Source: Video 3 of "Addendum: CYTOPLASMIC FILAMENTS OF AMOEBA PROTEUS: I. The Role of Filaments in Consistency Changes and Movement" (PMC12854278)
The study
The authors prepare a cell-free cytoplasmic extract from the giant amoeba Amoeba proteus and examine it by light and electron microscopy, to study the basis of cytoplasmic movement. Chilled amoebas were centrifuged, the layer of membrane-bounded bags of cytoplasm was lysed, and large plasma membrane fragments were spun out at 1,000 g. The supernatant, Extract 1, contains small organelles including mitochondria, called "particles".

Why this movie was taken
It records Extract 1 sealed under a coverslip with 2 mM ATP and warmed to 22°C. There are no intact cells and no fluorescent markers; the image is greyscale phase contrast. Three scenes of the extract, from separate film sequences, follow one another, with text cards that are not data. The original 16-mm film was shot at 30 frames per second and is played in real time. The caption gives scene lengths of 10, 15 and 18 s; the first card says 14 s for scene 1. That card gives a 100x objective and a frame width of about 24 µm (approximate). No clock is printed in the frames shown.

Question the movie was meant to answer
What, if anything, do the particles do in the warmed extract with ATP, and does this differ between the scenes?

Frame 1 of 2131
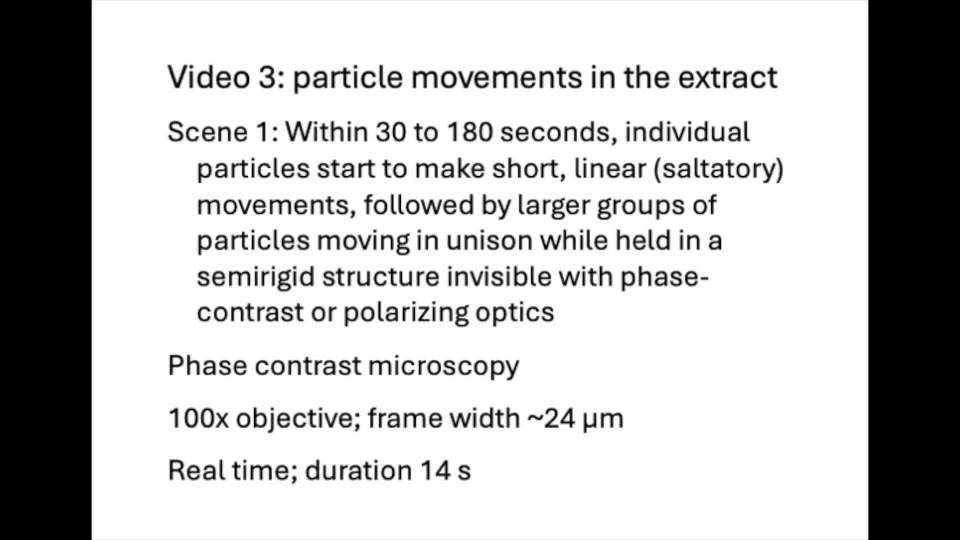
Amoeba proteus moves by streaming its cytoplasm into pseudopods, work now attributed largely to actin filaments and myosin, which hydrolyses ATP to pull on them. Extract 1 takes this machinery out of the cell: it keeps soluble proteins, any filaments or subunits that survive lysis, and small organelles such as mitochondria, but has lost intact cells and the large plasma membrane sheets. Chilling probably holds contractile activity down, so warming to 22°C with 2 mM ATP tests whether cytoplasm can generate movement without a cell cortex or a pressure difference between the cell's front and rear.

The organelles serve as the tracers, because single actin filaments are far too thin for phase contrast to resolve. Free particles should jiggle by Brownian motion; a motor or contracting filament should pull one along a straight, sudden run; a cross-linked gel should make neighbours travel together. Passive flow under the coverslip could also carry neighbours together, so starts, stops and differing directions will matter.

The extract's state cannot yet be judged, since this frame is only a title card. It gives the authors' account, saltations within 30 to 180 seconds and then group movement in an invisible semirigid structure, which the footage has still to show.

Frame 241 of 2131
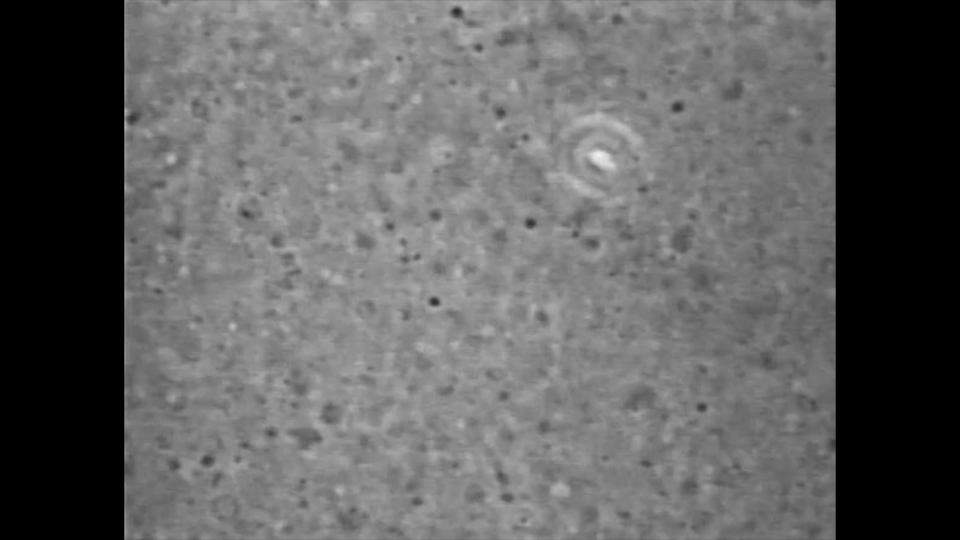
The warmed extract now comes into view as a dispersed suspension: the organelles lie singly or in small clusters across the field, with no large clot and no cleared zone. At this point, then, any contractile material here has not visibly gathered the particles into one mass. By the card's approximate scale, many compact dark particles are about 0.3 to 0.5 µm across and the larger ones nearer 1 µm. Mitochondria are probably among the larger bodies, with small vesicles or granules among the rest, but phase contrast cannot identify them.

No fibres show between the particles, which fits either a viscous fluid or a mesh of filaments too thin to resolve. In plain water particles this small should wander a micrometre or more within a second. In the authors' companion film of cold extract, described as showing only Brownian movement, they stray just 0.1 to 0.2 µm from their neighbours in a second or so, so small wandering alone will not reveal a mesh. Better evidence will be directed or deforming movement, which the cold extract lacks. One still view cannot show saltation or group movement, and particles lie at different depths, so fading could simply mean leaving focus.

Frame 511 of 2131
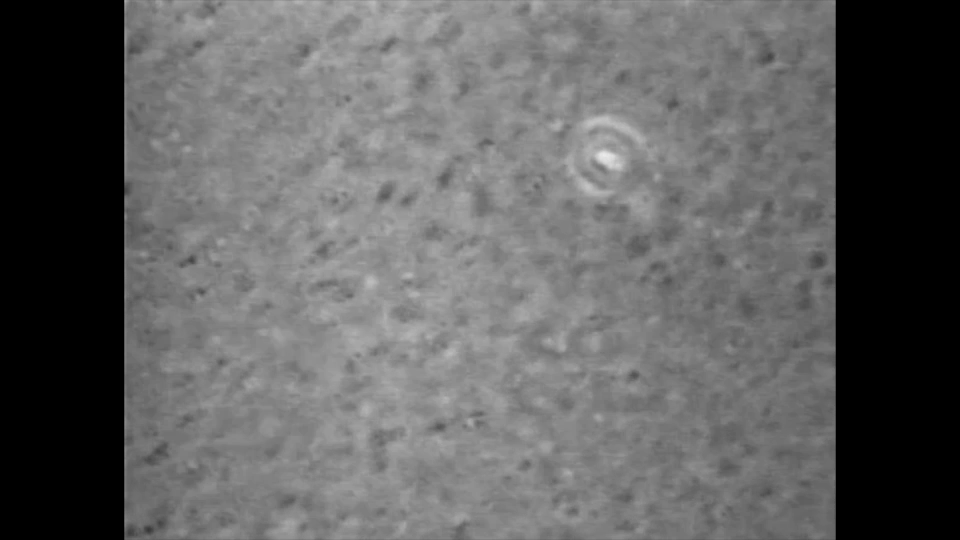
The extract is flowing as one sheet of material, and the flow speeds up and then turns almost right round. For the first 2 s all parts drift one way at about 1 µm/s, so several well-separated particles move about 1.6 µm in 1.5 s. The speed then rises to roughly 3 µm/s and peaks near 4 µm/s. Over the last 3 s the heading swings through about 160 degrees, so the organelles end up travelling almost back the way they came, at about 2.5 µm/s. Many therefore leave the view or the focal plane.

Neighbours keep company throughout, but one side of the field runs up to about 1.7 times faster than the other. The material is sheared at several per cent per second, with little net spreading or gathering. A stage shift alone cannot make such a gradient, although the stationary ringed speck, probably dirt in the optics, would not reveal stage drift.

A pull whose site changes, as when actin and myosin shorten a mesh first in one place and then another, could turn the flow like this; liquid swirling under the coverslip could too. While the drift was slow, no single particle clearly ran ahead of its neighbours, so saltation is not seen here.

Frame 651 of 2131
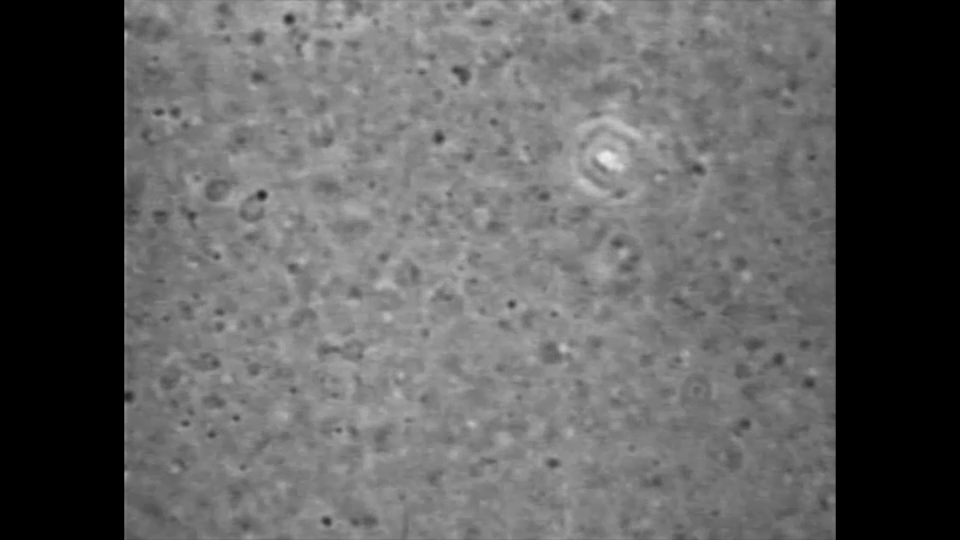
The extract's shared movement is slowing rather than breaking up. A dark particle beside a ring-shaped body, probably a vesicle, drifts steadily one way, its speed falling from roughly 2 µm/s early on to about 0.5 µm/s at the end. The two stay side by side throughout, so they may be attached or held in the same material.

Other dark particles several micrometres away move in much the same direction and slow too, but over the last 2.3 s their travel ranges from about 1 to 2 µm. The material is therefore deforming as it moves, shortening along one axis while it lengthens across it, with little change in area. Individual organelles stray only about 0.15 µm from their neighbours in 0.8 s. That is scarcely different from the authors' cold extract, so it shows a viscous medium but does not by itself reveal a gel.

The smooth slowing fits a filament network relaxing after contraction or being braked by its links, but flow dying away in thick fluid would look similar. No particle clearly darts past its neighbours, so saltation is still undemonstrated.

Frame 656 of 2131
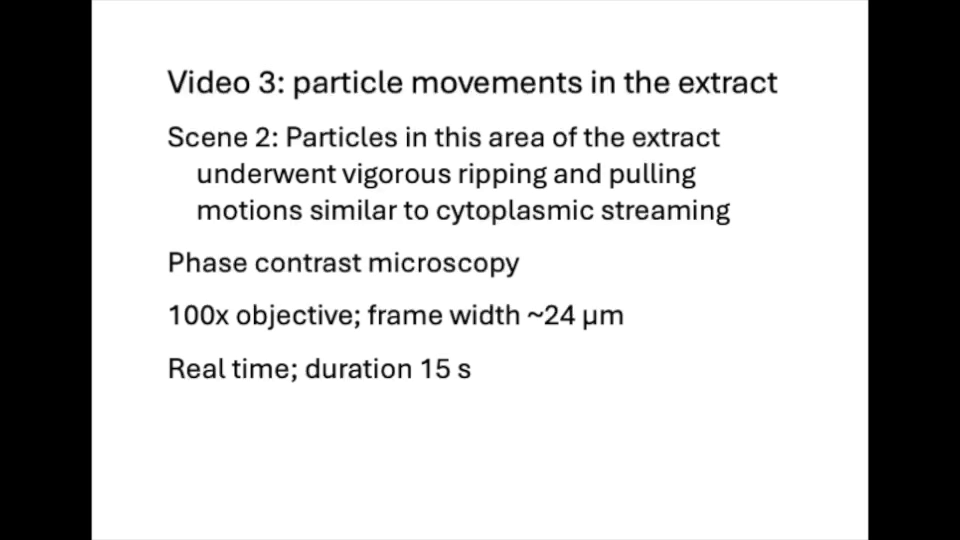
The extract shows no new behaviour here: scene 1 ends with the dark particle still beside its probable vesicle and the surrounding organelles keeping their arrangement. The card then introduces a separate area, so any jump in speed or change in particle arrangement at the cut cannot be read as one region changing over time.

The authors report vigorous ripping and pulling there, resembling cytoplasmic streaming. If so, that area probably holds a more connected or more strongly contracting actin–myosin network. Contraction would put the mesh under tension, and broken links would let its pieces recoil. Later work on amoeba cytoplasm showed that calcium can trigger contraction when ATP is present, so local differences in calcium, as well as filament density, could matter.

Groups that abruptly separate, reverse or spring back would support tension and rupture; smooth, graded motion would leave passive flow a serious alternative.

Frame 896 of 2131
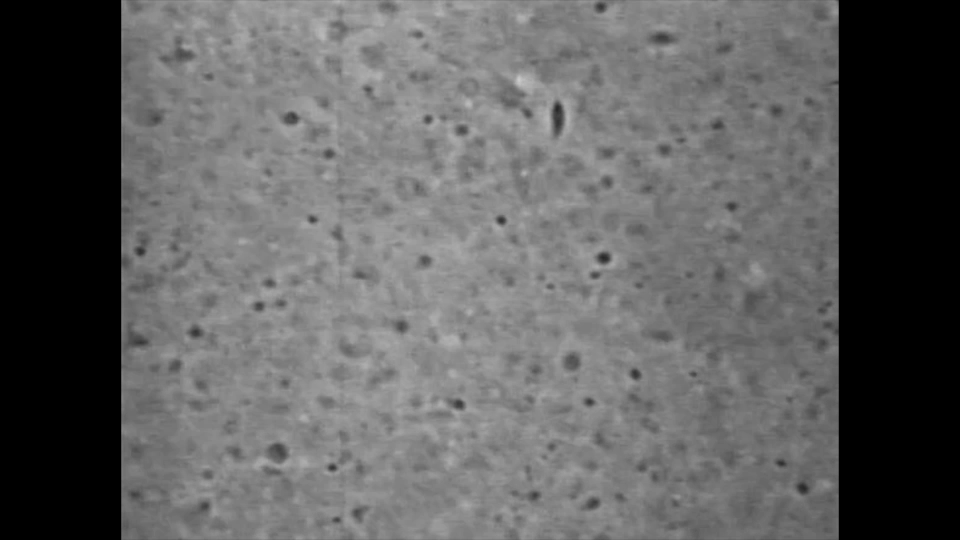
The extract in this second area is still a dispersed suspension, with organelles spread through the field and no dense clot or cleared gap. If a contractile network is present, it has not drawn its cargo into one mass. That doesn't rule out tension: actin and myosin can pull locally while cross-links keep breaking and re-forming, so material moves without collecting.

This is the only view of the area so far, so it cannot show the reported ripping and pulling. Most compact particles look round rather than smeared along a common axis, which argues only against very fast shared movement at this instant; a few micrometres per second would leave almost no blur.

One dark, spindle-shaped body about 1.2 µm long stands out. It could be an elongated mitochondrion, a crystal or dirt. If it travels or turns with its neighbours, it will help show whether the surrounding material stretches, shears or rotates.

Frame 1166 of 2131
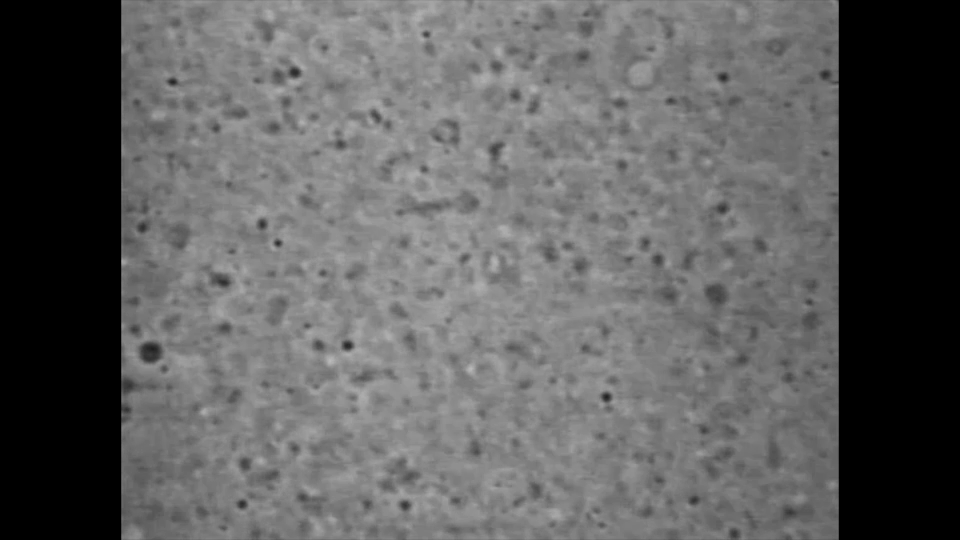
The extract in this area keeps moving for the full 9 s, and its parts come to travel in directions that differ by up to a right angle, so the material is stretching and shearing. The spindle-shaped body moved about 2 µm one way, then turned nearly at right angles before disappearing. It also broadened into a wedge, as a tumbling flat plate, perhaps a crystal, would.

A pale round body, probably a vesicle, travels at about 1.1 to 1.4 µm/s on a curving path. In the last 1.5 s the largest dark body moves away from it, adding roughly 3.3 µm to their separation, which a stage shift cannot do.

One compact dark particle with a fainter companion behaves differently from its surroundings. Late in the interval it runs almost straight for about 3.3 µm in 1.3 s, some 2.5 µm/s, overtaking one small neighbour that drifts across its line at about 1.1 µm/s and leaving another 2.4 µm behind. This is the nearest thing yet to a saltation, as if a motor or a shortening fibre had hold of that particle alone. It blurs partway, however, so it may instead ride in a faster layer at another depth.

ATP-driven contraction toward several sites would fit the wider pattern, but spreading flow under the coverslip could too. No recoil or rupture is established, so "ripping" remains the authors' description.

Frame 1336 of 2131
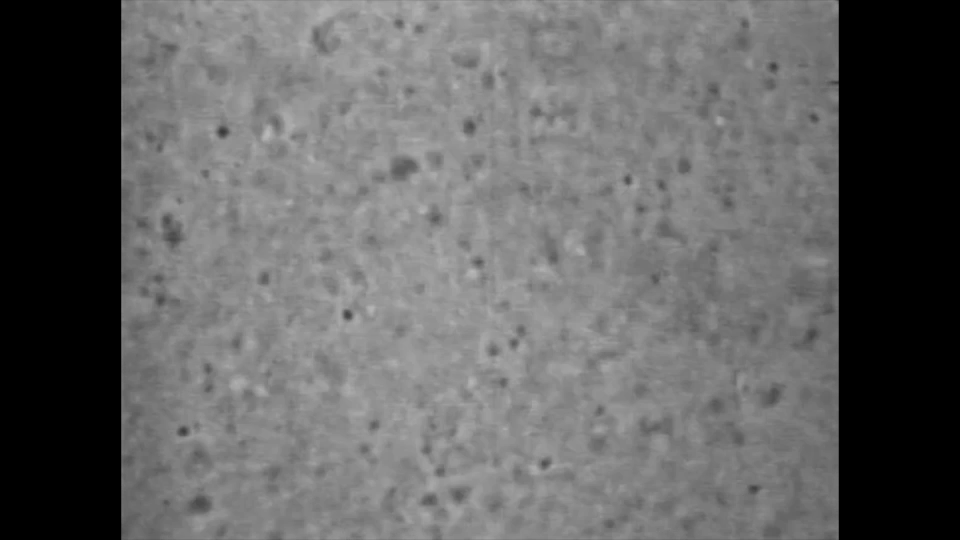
The extract first keeps stretching, then surges. For about a second most particles share one heading at roughly 1 µm/s while fanning sideways, so the largest dark body and the pale vesicle separate by about another micrometre. The flow then speeds up within a few tenths of a second to roughly 3.5 to 5 µm/s. It holds much the same heading for some 3 s, carrying one set of organelles out of view and another in, many of them out of focus or drawn into oblique streaks.

In the last second the speed falls back to 1 to 2 µm/s and the particles look rounder. Then, in the final tenth of a second, the material jerks back against its earlier heading by about 0.3 to 1 µm, farther on one side than on the other; a large dark body goes back about 0.7 µm. A recoil of stretched material would look like this, but the picture also softens at that instant, and a nudge to the stage or focus as filming stopped cannot be excluded.

Intermittent actin–myosin contraction, with links slipping or breaking, could drive such unsteady flow. In a reconstituted Amoeba proteus system, actomyosin gel broke and slipped under fast shear (PMC3734023). Pressure-driven flow under the coverslip remains an alternative; no tear is visible.

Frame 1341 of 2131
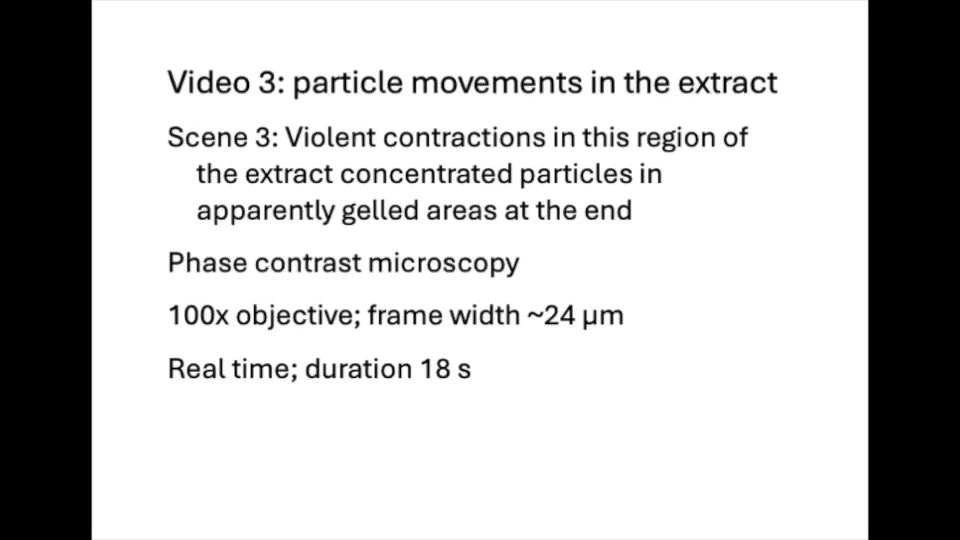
The extract shows no further change here: scene 2 ends with its organelles still dispersed, so whatever moved them in that area did not gather them into a mass. The card now introduces a third area, which cannot be read as the second one at a later time.

The authors report violent contractions there that concentrate particles in apparently gelled regions. If so, actin and myosin probably shorten a mesh that is connected enough to carry its trapped organelles inward, squeezing fluid out as it condenses. Whether a network streams or collapses probably depends on how its cross-linking balances its pull; later work on amoeba extracts suggested that gels contract most readily when partly loosened.

Contraction predicts neighbours converging, fluid clearing around them, and less jiggling within the dense region. Passive flow alone should not readily concentrate particles, but sticking together, or drifting into focus, could mimic it.

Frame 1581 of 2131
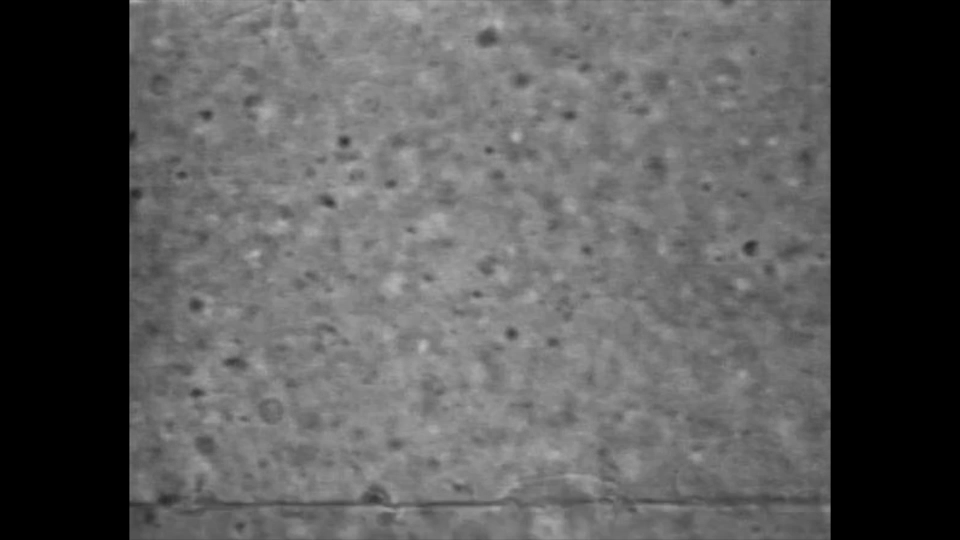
The extract in this third area starts out uncondensed: its organelles are scattered singly or in loose groups, with no dense mass and no cleared fluid. If an actin–myosin network is already linked up here, it has not yet shortened enough to gather its cargo.

Most compact dark particles are roughly 0.3 to 0.7 µm across, and a pale ringed body of about 0.9 µm is probably a vesicle. They are somewhat more numerous on one side of the field, but differences in depth could account for that. One view cannot show whether anything is moving.

The straight line spanning the field, with a faint arc beside it, is probably a film splice rather than a filament bundle. If so, what follows may have been filmed at another moment or place, and this view is not a safe baseline for the concentration the authors report at the end. Real condensation should bring known neighbours closer together, not just bring more particles into focus.

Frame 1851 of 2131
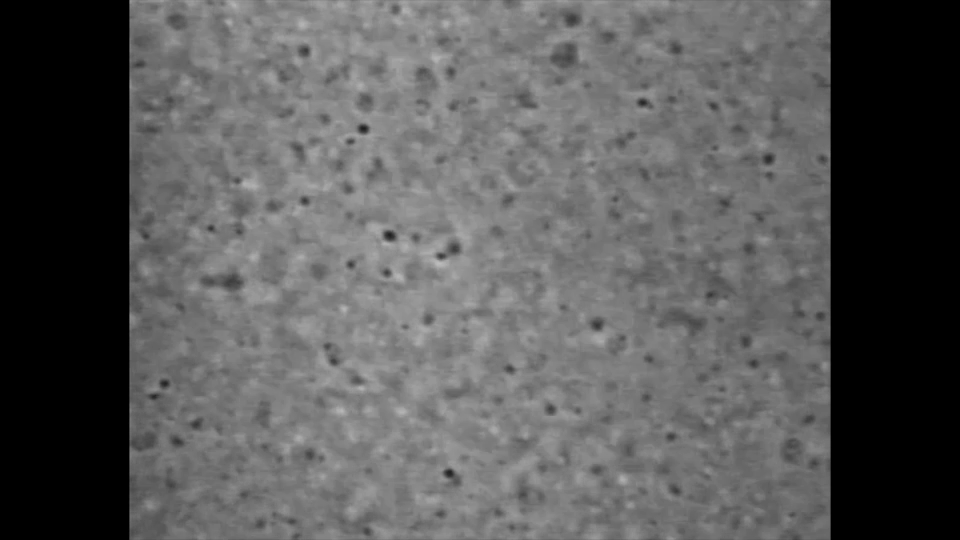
The extract here is slowly deforming, but it is not yet condensing. Over nearly 9 s the material shortens along one axis by roughly 0.7% per second, about 6% in all, while it lengthens across that axis by some 3%. Its area in view therefore falls by only 2 to 3%. The authors' cold extract, judged the same way, does not deform, so something beyond Brownian movement is at work.

Some neighbours do draw together: two dark particles lying along the shortening axis close from about 5.3 to 4.1 µm over 6 s, while another pair stays 1.8 to 1.9 µm apart. The average drift is only about 0.1 µm/s, rising to about 0.5 µm/s in the last second. Organelles stray about 0.15 µm from their neighbours in 0.8 s, hardly more than in the cold extract, so their steadiness shows a viscous medium and not necessarily a gel.

Actin–myosin pulling along one direction on a weak mesh could produce this slow strain, and a stage shift cannot; gentle stretching flow under the coverslip remains possible. No dense mass, cleared fluid or violent contraction has appeared.

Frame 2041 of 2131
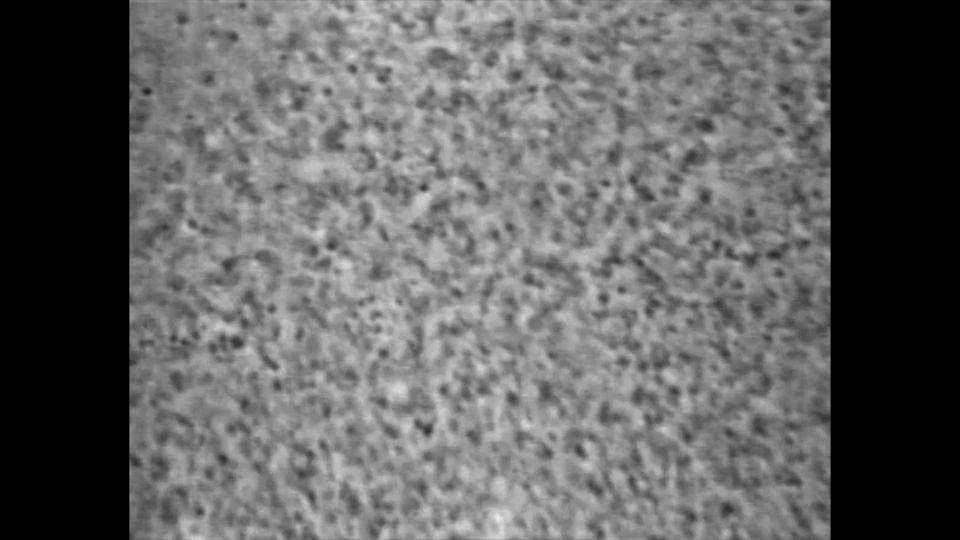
The extract is next seen racing past, and then a packed mass of organelles arrives and condenses in view. The change from slow creep is not continuous: the last slow picture is about a tenth brighter and every particle in it is gone at the next view. The camera was therefore probably stopped and restarted, and an unknown time may be missing, so no sudden onset can be read here.

After that break the particles are drawn into streaks whose axis bends across the field. As the first dense material enters, about 1.7 s later, it moves at roughly 10 to 18 µm/s, slowing to 5 µm/s and then to little over 1 µm/s by the end.

From the moment its organelles can be followed, the mass shrinks in both directions in the plane. Over the last 3.2 s tracked material shortens by about a third along one axis and 15% across it, so its area falls to a little over half. The trailing material keeps catching up with the slower material beside a shrinking, particle-poor corner. Liquid flow that conserves volume would have to escape in depth to do this.

This fits actin–myosin shortening a cross-linked mesh that carries its trapped organelles and squeezes out fluid, though most of the crowding happened before the mass came into view. Whether it has gelled is untested.

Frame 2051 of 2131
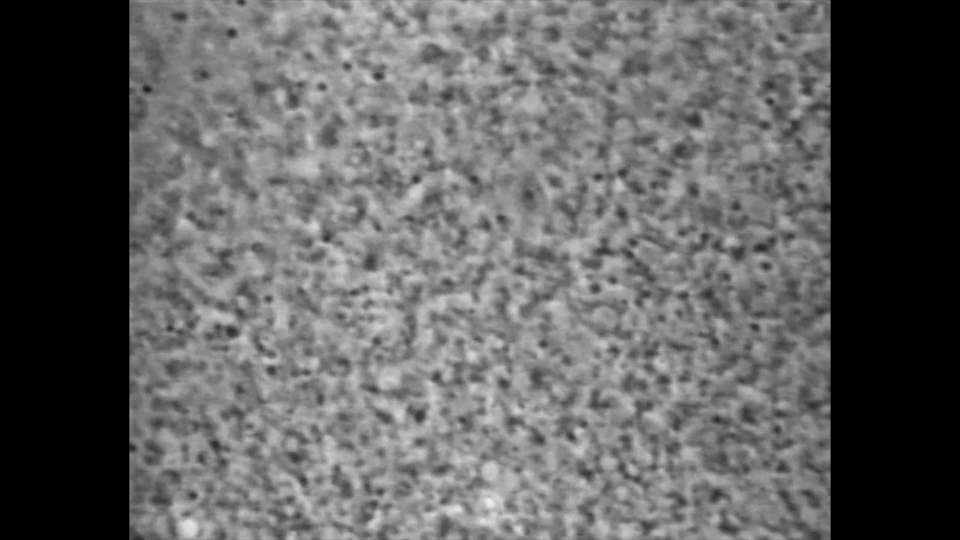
The dense material keeps travelling as a coherent mass and compacting. Over about a third of a second, organelles deep in the mass move roughly 0.6 µm toward the particle-poor corner, nearly 2 µm/s, while those bordering that corner move much less. Recognisable bodies about 12.6 µm apart along this line therefore close by roughly 3%, a rate near 10% per second. Across the line the material also shortens, at about half that rate. The movement is now far below the 10 µm/s or more at which the mass arrived.

Close neighbours, including two pale, probably vesicular bodies, keep their spacing to within about 0.1 µm. Crowding and a thick medium could account for that much, since organelles stray little even in the authors' cold, dispersed extract. The graded approach over many micrometres is the stronger sign of a connected mesh. Actin–myosin shortening explains it; material pushed from behind against slower extract would look similar, and no fluid is visibly being expelled. A stage shift cannot change these spacings.

